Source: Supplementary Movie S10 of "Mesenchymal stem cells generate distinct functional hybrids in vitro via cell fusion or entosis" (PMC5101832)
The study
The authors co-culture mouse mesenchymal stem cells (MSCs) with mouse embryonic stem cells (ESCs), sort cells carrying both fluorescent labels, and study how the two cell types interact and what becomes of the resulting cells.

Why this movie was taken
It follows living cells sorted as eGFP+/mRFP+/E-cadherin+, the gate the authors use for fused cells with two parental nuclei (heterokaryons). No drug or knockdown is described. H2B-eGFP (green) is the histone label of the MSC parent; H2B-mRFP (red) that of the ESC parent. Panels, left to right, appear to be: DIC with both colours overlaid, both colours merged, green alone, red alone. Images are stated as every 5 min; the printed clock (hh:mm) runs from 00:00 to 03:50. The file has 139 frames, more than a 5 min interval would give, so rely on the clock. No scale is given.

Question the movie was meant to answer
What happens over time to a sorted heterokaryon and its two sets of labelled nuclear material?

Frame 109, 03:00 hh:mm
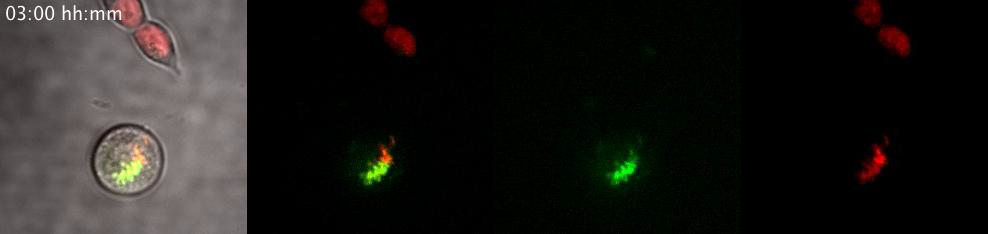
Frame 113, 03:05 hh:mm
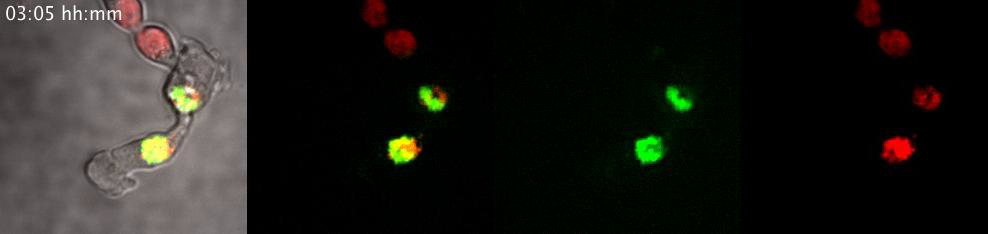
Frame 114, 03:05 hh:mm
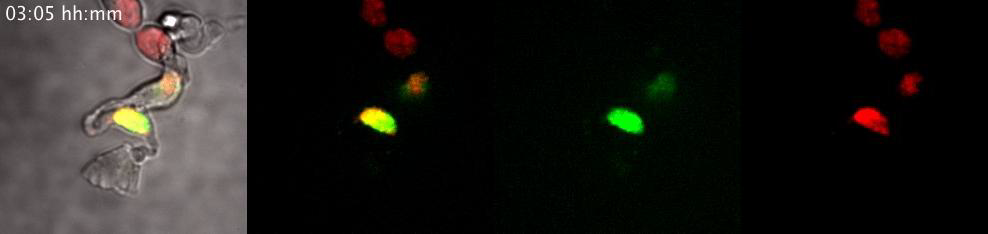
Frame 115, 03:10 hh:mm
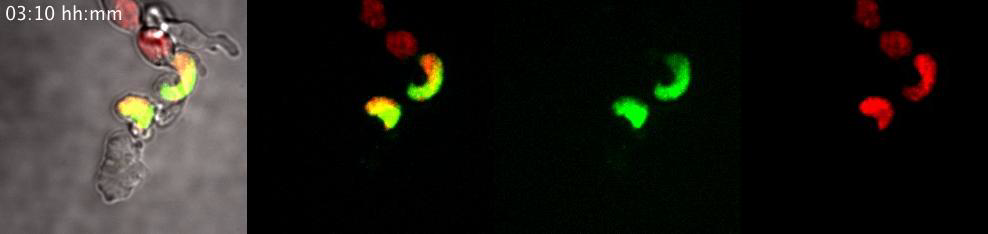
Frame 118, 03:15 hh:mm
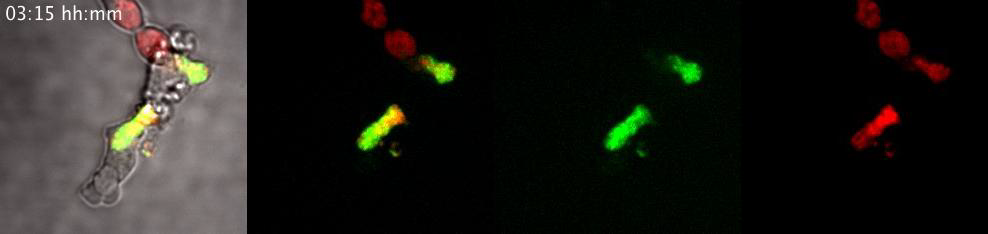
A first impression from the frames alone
Parental chromatin sets keep opposite ends from the mitotic plate into both daughter nuclei. Seen: after the two sets join, H2B-mRFP-rich and H2B-eGFP-rich chromatin sit end to end in one array (frames 99-111). Both daughters again grade from an mRFP-rich to an eGFP-rich end (113-121), and stretching the farther nucleus into a rod and back does not stir them (118-119). Known: chromosomes often keep their neighbours roughly through mitosis, and parental genomes can stay apart in early mouse embryos. Inference: a somatic hybrid nucleus inherits a 'seam' between genomes, so early reprogramming may happen in a shared nucleoplasm with little contact between parental chromosomes. The late mottling at frame 139 is abrupt and comes with an mRFP drop, so it may be a change of view.

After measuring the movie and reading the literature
Fused-cell nuclei keep parental chromatin in separate halves
In both filmed divisions of fused mouse stem cells, chromatin labelled by each parent cell lay side by side on the dividing plate and then in opposite parts of all four daughter nuclei, and in the one daughter followed longest a faint two-sided pattern was still there about ten hours later.

What is missing comes first: no DNA label, 3D stack or nuclear-envelope marker is available. The movies show where labelled histones are, not genomes directly, and any effect on reprogramming is untested.

A fused cell starts with two nuclei, green from the mesenchymal parent and red from the embryonic stem cell parent. The paper says that its first division mixes the two genomes. In 2 of 2 filmed divisions, and 4 of 4 daughters just after them, the two labels instead stay side by side.

In the main movie the sets condense apart, then join end to end in one bent plate whose ends differ five- to six-fold in colour ratio. Both daughters are polarised, mostly by 1.2-2.1 log2 units. A two-pixel channel shift yields only 0.2-0.8, and there is no measurable bleed-through. Two corrections: the rod is clearest in the lower daughter at frames 117-118, and its late mixing is gradual. That loss counts against persistence. Red falls selectively and the other daughter is still polar at frame 139, so a turn or focus change is plausible but unproven.

S11 repeats the result. Contrast is still 2.4 in both daughters 3.75 hours after division. The one followed to the end falls from about 3.4 to 0.9 by 10.5 hours. Why does it fade? Heterokaryons that never divide fade too (S9: 4.2 to 2.1; S1: 4.45 to 2.3), although their chromatin is in two nuclei; S2 shows no clear trend. Histone exchange alone can therefore erase colour, consistent with the fast H2B fraction cited in PMC2903487.

I tested whether mixing would have been noticed. Swapping a tenth of small patches in real S11 nuclei drops the variance explained by a plane to 0.52-0.68. The observed medians stay at 0.77-0.85 while the step falls from 3.55 to 1.33. Patchy mixing is therefore disfavoured. Against my reading, the boundary widens from 6.5 to 10-11 pixels, more than exchange alone predicts, although not relative to the lengthening nucleus. S11 also fades about twice as fast per frame as undivided cells. Blending at the boundary, or mixing finer than the optics, remains possible.

Figure 5a prints the two-coloured daughters out to 540 minutes and Figure 5c draws a gradient, while the text says 'mixed' and no measurement was found. The supplementary page on fused cells shows no division. The nearest opened paper, on zygotes, cites parental sets staying apart through the first division. What is left as new is the somatic-fusion case and its persistence, resting on one long-followed daughter. The main movie's clock may be compressed threefold (inference). Deciding test: parental DNA labels or strain-specific FISH with a lamin marker, hours after division, in many hybrids.

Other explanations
1. True chromosome intermixing explains S11's fade: about 25% as main cause. For: wider boundary in pixels, faster fade per frame than S1/S9. Against: patch-swap test. Sub-resolution mixing cannot be excluded.
2. Two separate touching nuclei in each daughter: about 10%. One outline in S11's late daughter, and its boundary is broader (width/length 0.13-0.21) than in S1's two nuclei (0.03-0.13), though S9's two nuclei span 0.06-0.22, so this does not decide. No envelope marker; lobed early S11 daughters leave it open.
3. Registration, bleed-through or display scaling: about 3% for the plate and S11; possible for frames 137-139 of the lower daughter.
4. Histone exchange creates the pattern: about 3%; it erases contrast (S1, S9) and cannot place red at one end.
5. Projection or viewing angle makes mixed genomes look split: about 5%; four daughters show it. Viewing angle can hide the split, and may do so late in the lower daughter.
6. Two aligned spindles rather than one: not testable, no spindle label.

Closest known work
Nearest opened: PMC8563290 (passages), bovine zygotes, citing Reichmann 2018 that two spindles keep parental genomes apart through the first division of mouse zygotes. Same: neighbouring genomes share one division unmixed. Left as new: a somatic/ES fusion rather than a zygote, both daughters seen polarised, and one followed about 10 h.
PMC5101832 (source, opened): same cells; Fig 5a shows the pattern, text calls the genomes mixed.
PMC2903487 (passages): photoactivated H3 on single chromosomes; morphology set within an hour after mitosis, changing little later; sister positions similar in some pairs, variable in others. Cites a 40% H2B fraction turning over with a half time near 2 h. Supports stable domains plus label exchange; not hybrids.
PMC4226931 (abstract only): parental pericentric separation in hybrid mouse spermatocytes; meiotic.
PMC7084716 and PMC8431460 (reviews, passages): heterokaryon-to-synkaryon transition; nothing on spatial separation found. PMC5741742 (passages): ES-fibroblast hybrids; nothing on nuclear layout found.
Recalled, not opened: photobleaching studies of layout through mitosis, parental separation in early mouse embryos, 1970s human-mouse hybrid nuclei; the last could pre-empt this.

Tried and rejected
- Frame repetition or splicing: none.
- Bleed-through and 2 px misregistration as the cause: rejected for plate and S11, not for the last frames of the lower daughter.
- My first reading that S11's boundary 'hardly widens': corrected. It widens in pixels (6.5 to 10-11) but not relative to nuclear length.
- S11's colour fade as a clock of genome mixing: rejected, since S9 and S1 fade without possible DNA mixing.
- S2 as a decay control: no trend, focus and saturation vary.
- Boundary width to tell one nucleus from two: undecided, S1 and S9 disagree.
- Boundary fits in rod-like or late nuclei of the main movie: unstable (width/length 0.03-0.51), not used.
- Ten literature searches found no live measurement of parental domains in a somatic synkaryon; open-access corpus only.

